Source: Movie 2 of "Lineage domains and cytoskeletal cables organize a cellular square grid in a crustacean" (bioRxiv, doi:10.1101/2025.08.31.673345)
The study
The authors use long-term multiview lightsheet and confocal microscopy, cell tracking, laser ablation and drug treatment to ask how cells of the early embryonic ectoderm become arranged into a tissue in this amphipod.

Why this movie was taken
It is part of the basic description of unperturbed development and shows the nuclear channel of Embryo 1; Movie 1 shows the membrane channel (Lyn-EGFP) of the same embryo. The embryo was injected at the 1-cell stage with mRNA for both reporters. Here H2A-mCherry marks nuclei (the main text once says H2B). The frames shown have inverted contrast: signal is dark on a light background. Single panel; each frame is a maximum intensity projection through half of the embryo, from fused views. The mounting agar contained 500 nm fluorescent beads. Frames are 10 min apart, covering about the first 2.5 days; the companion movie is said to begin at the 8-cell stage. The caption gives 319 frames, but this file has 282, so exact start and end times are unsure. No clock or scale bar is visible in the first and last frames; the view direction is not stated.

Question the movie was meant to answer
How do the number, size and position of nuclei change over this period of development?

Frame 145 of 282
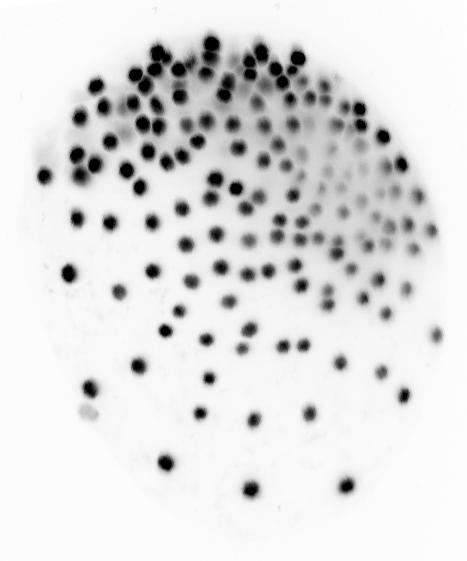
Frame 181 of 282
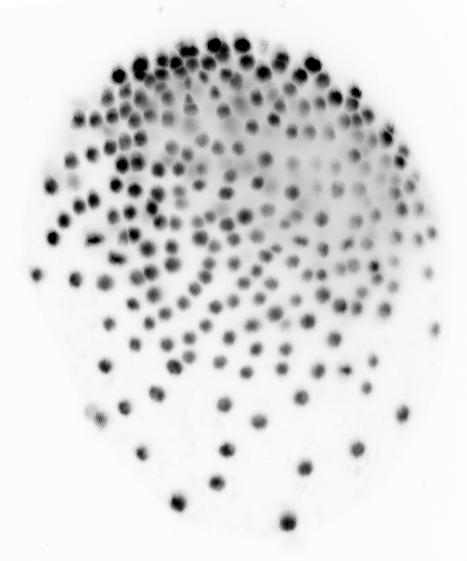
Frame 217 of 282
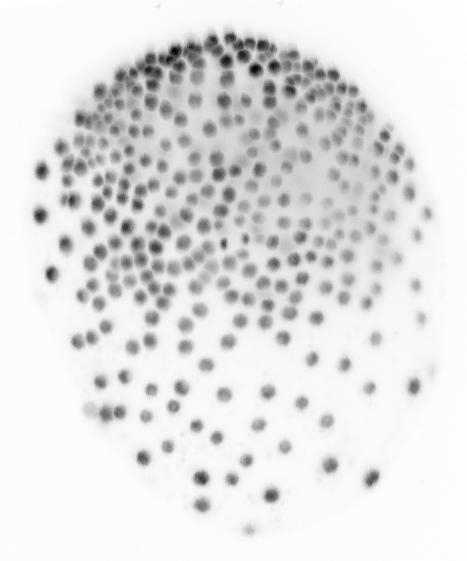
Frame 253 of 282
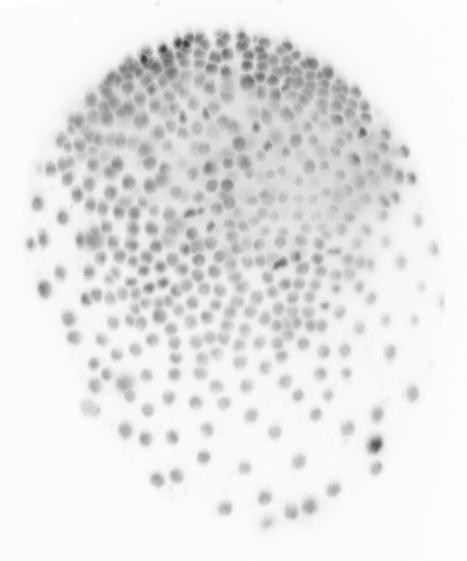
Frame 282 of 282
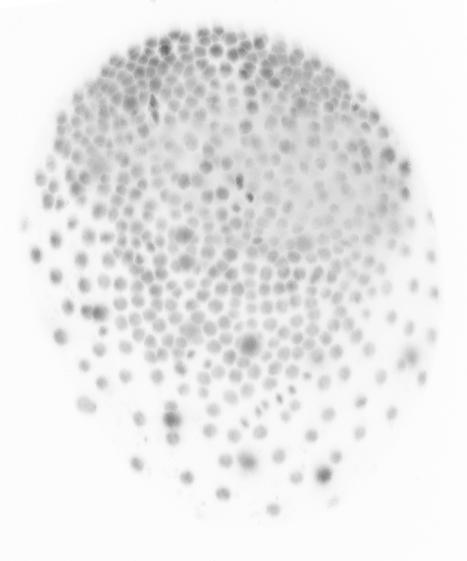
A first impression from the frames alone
Strongly labelled, blurred nuclei enter from the lower margin and disperse singly under the surface cells. Seen: dark, blurred nuclei appear near the lower margin at 249-257, several lie along the pole at 265, and by 273-282 they are spaced apart and farther inward among paler surface nuclei. Inference: spacing after close entry suggests individual migration, perhaps with mutual repulsion, by yolk-associated, mesodermal or other internal cells. Retained H2A-mCherry suggests fewer divisions. Identity and continuous tracks are not resolved, and frame-to-frame identity is assumed.

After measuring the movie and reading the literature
Bright blurred nuclei; two outrun the surface sheet
In one shrimp-like embryo about two days old, at least five bright, blurred nuclei pass among the sharper surface nuclei, and two of the five clearly move against the surrounding cell sheet, but their depth, identity and cause of movement are unknown.

An amphipod embryo at this stage is an outer sheet spreading over yolk; the precursors of muscle, gut and germ line have already gone inside. Do the dark, blurred nuclei late in Movie 2 belong to inner cells moving on their own? Depth and lineage cannot be tested in this projection, and there is one embryo.

The nuclei are real. Of five followed, four become visible at or near the lower or lower-right outline between frames 247 and 259; the fifth was at the left edge from about frame 228. Similar uncounted ones appear elsewhere. As the movie projects half the embryo, first appearance may only mean crossing a cut plane.

In frames free of close neighbours, all five have 1.8-2.6 times the summed signal of surface nuclei. Four have a clearly wider halo; nucleus A is borderline (0.35 against a control 95th percentile of 0.34). Width at half height separates them poorly, and C and E sometimes dip below the ordinary surface peak.

The main test of independence ran the same follower on surface nuclei (307 tracks). A exceeded the control 99th percentile in 6 of 6 windows and B in 7 of 7. C did so in 1 of 10, D in 0 of 4 and E in 0 of 15. A moved up and left while its neighbours drifted right; B moved up while its neighbours drifted down and right. So movement with the sheet is rejected for two of five and stands for the other three.

I infer that they lie below the surface, from halo and from overlap with surface nuclei that stay in place. Whether A and B crawl or are carried by yolk is untested. Bright surface nuclei left over the lower pole near frame 242, just before B and C appeared, so sinking and return is not excluded.

Two parts of the first reading fail. Dispersal by repulsion has no support: some pairs separated, others approached, and no measured pair came within 52 px. Fewer divisions is only one reading of stronger label.

The passages searched and six figures opened concern ectoderm and do not report these nuclei. The nearest paper opened labels Parhyale midgut precursors a day later. Older lineage papers were unavailable and may describe such cells. What may be new is narrow: two bright nuclei outrunning the sheet at about 50-56 hours. The authors' unprojected stacks could settle depth and origin.

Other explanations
1. Surface nuclei carried with the sheet: about 5% for A and B, 20-30% for C, D, E. For: C-E stay mostly within matched surface motion. Against: halo, a check overlaps.
2. Bright surface cells at the lower pole sank and reappeared as B or C: about 15%. For: similar bright nuclei there at 206-242, the last lost near (286,523) at about 242, 8 frames before B and C appear. Against: no sinking seen; the gap is untracked, so not excluded. Compatible with being internal afterwards.
3. Passive carriage by yolk or fluid movement: about 35% for A and B. For: no protrusions or cell outlines visible. Against: A and B differ in direction from D and E at the same time, so no single drift explains all. No flow marker in yolk to test it.
4. Hidden-half nuclei showing through, about 5%. For: half-embryo projection, so "entry" may mark a cut plane and not a birthplace. Against: differing directions, A and B sharpen on entry.
5. Dying cells or debris, about 5%. Against: nucleus-sized, followed for 17-38 frames, no fragmentation seen. The fixed blob near (92,408) is debris.
6. Fusion or display artefact, below 3%. Against: continuous tracks beside unaffected neighbours; no repeated frames.
7. Repulsion-driven spacing, below 10%. Against: mixed pair distances, none under 52 px.

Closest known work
Nearest opened: PMC5929908 (keyword passages), Parhyale lightsheet nuclei from 3 days; same species and method, labels paired midgut precursors and spaced extraembryonic nuclei. Differs: later stage, and passages seen do not describe bright blurred nuclei crossing against the sheet. Left as new: two such nuclei at about 50-56 hpf in one embryo, identity unknown. It cites Alwes 2011, Chaw and Patel 2012 and Browne 2005, which may already describe such cells and were not available.
PMC3878990 (opened): Parhyale germ plasm, 4-9 vasa-positive cells at 20-24 h; no movement at this stage.
PMC3572164 (opened): Parhyale lineage founders; no migration.
PMC4398973 (opened): Drosophila hemocytes spread under epithelium by contact repulsion; contacts resolved there, none here.
PMC6231767 (opened): fly serosa and yolk sac; no migrating yolk nuclei in passages seen.
PMC2830251 (not opened): Drosophila hemocyte imaging.

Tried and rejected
Threshold auto-linker mixed surface nuclei with targets; replaced by seeded tracks. FWHM separated poorly. Tracks G and H drifted and were dropped. The first motion control used a stricter linker than the targets and overstated E and C; the matched follower is used instead. My first report said every A and B window exceeded the largest control; with the matched control that holds for A (6 of 6) but only 3-4 of 7 for B. Movie 1 could not be matched cell by cell. No even-spacing statistic was made at n = 5. Searches found no direct match.

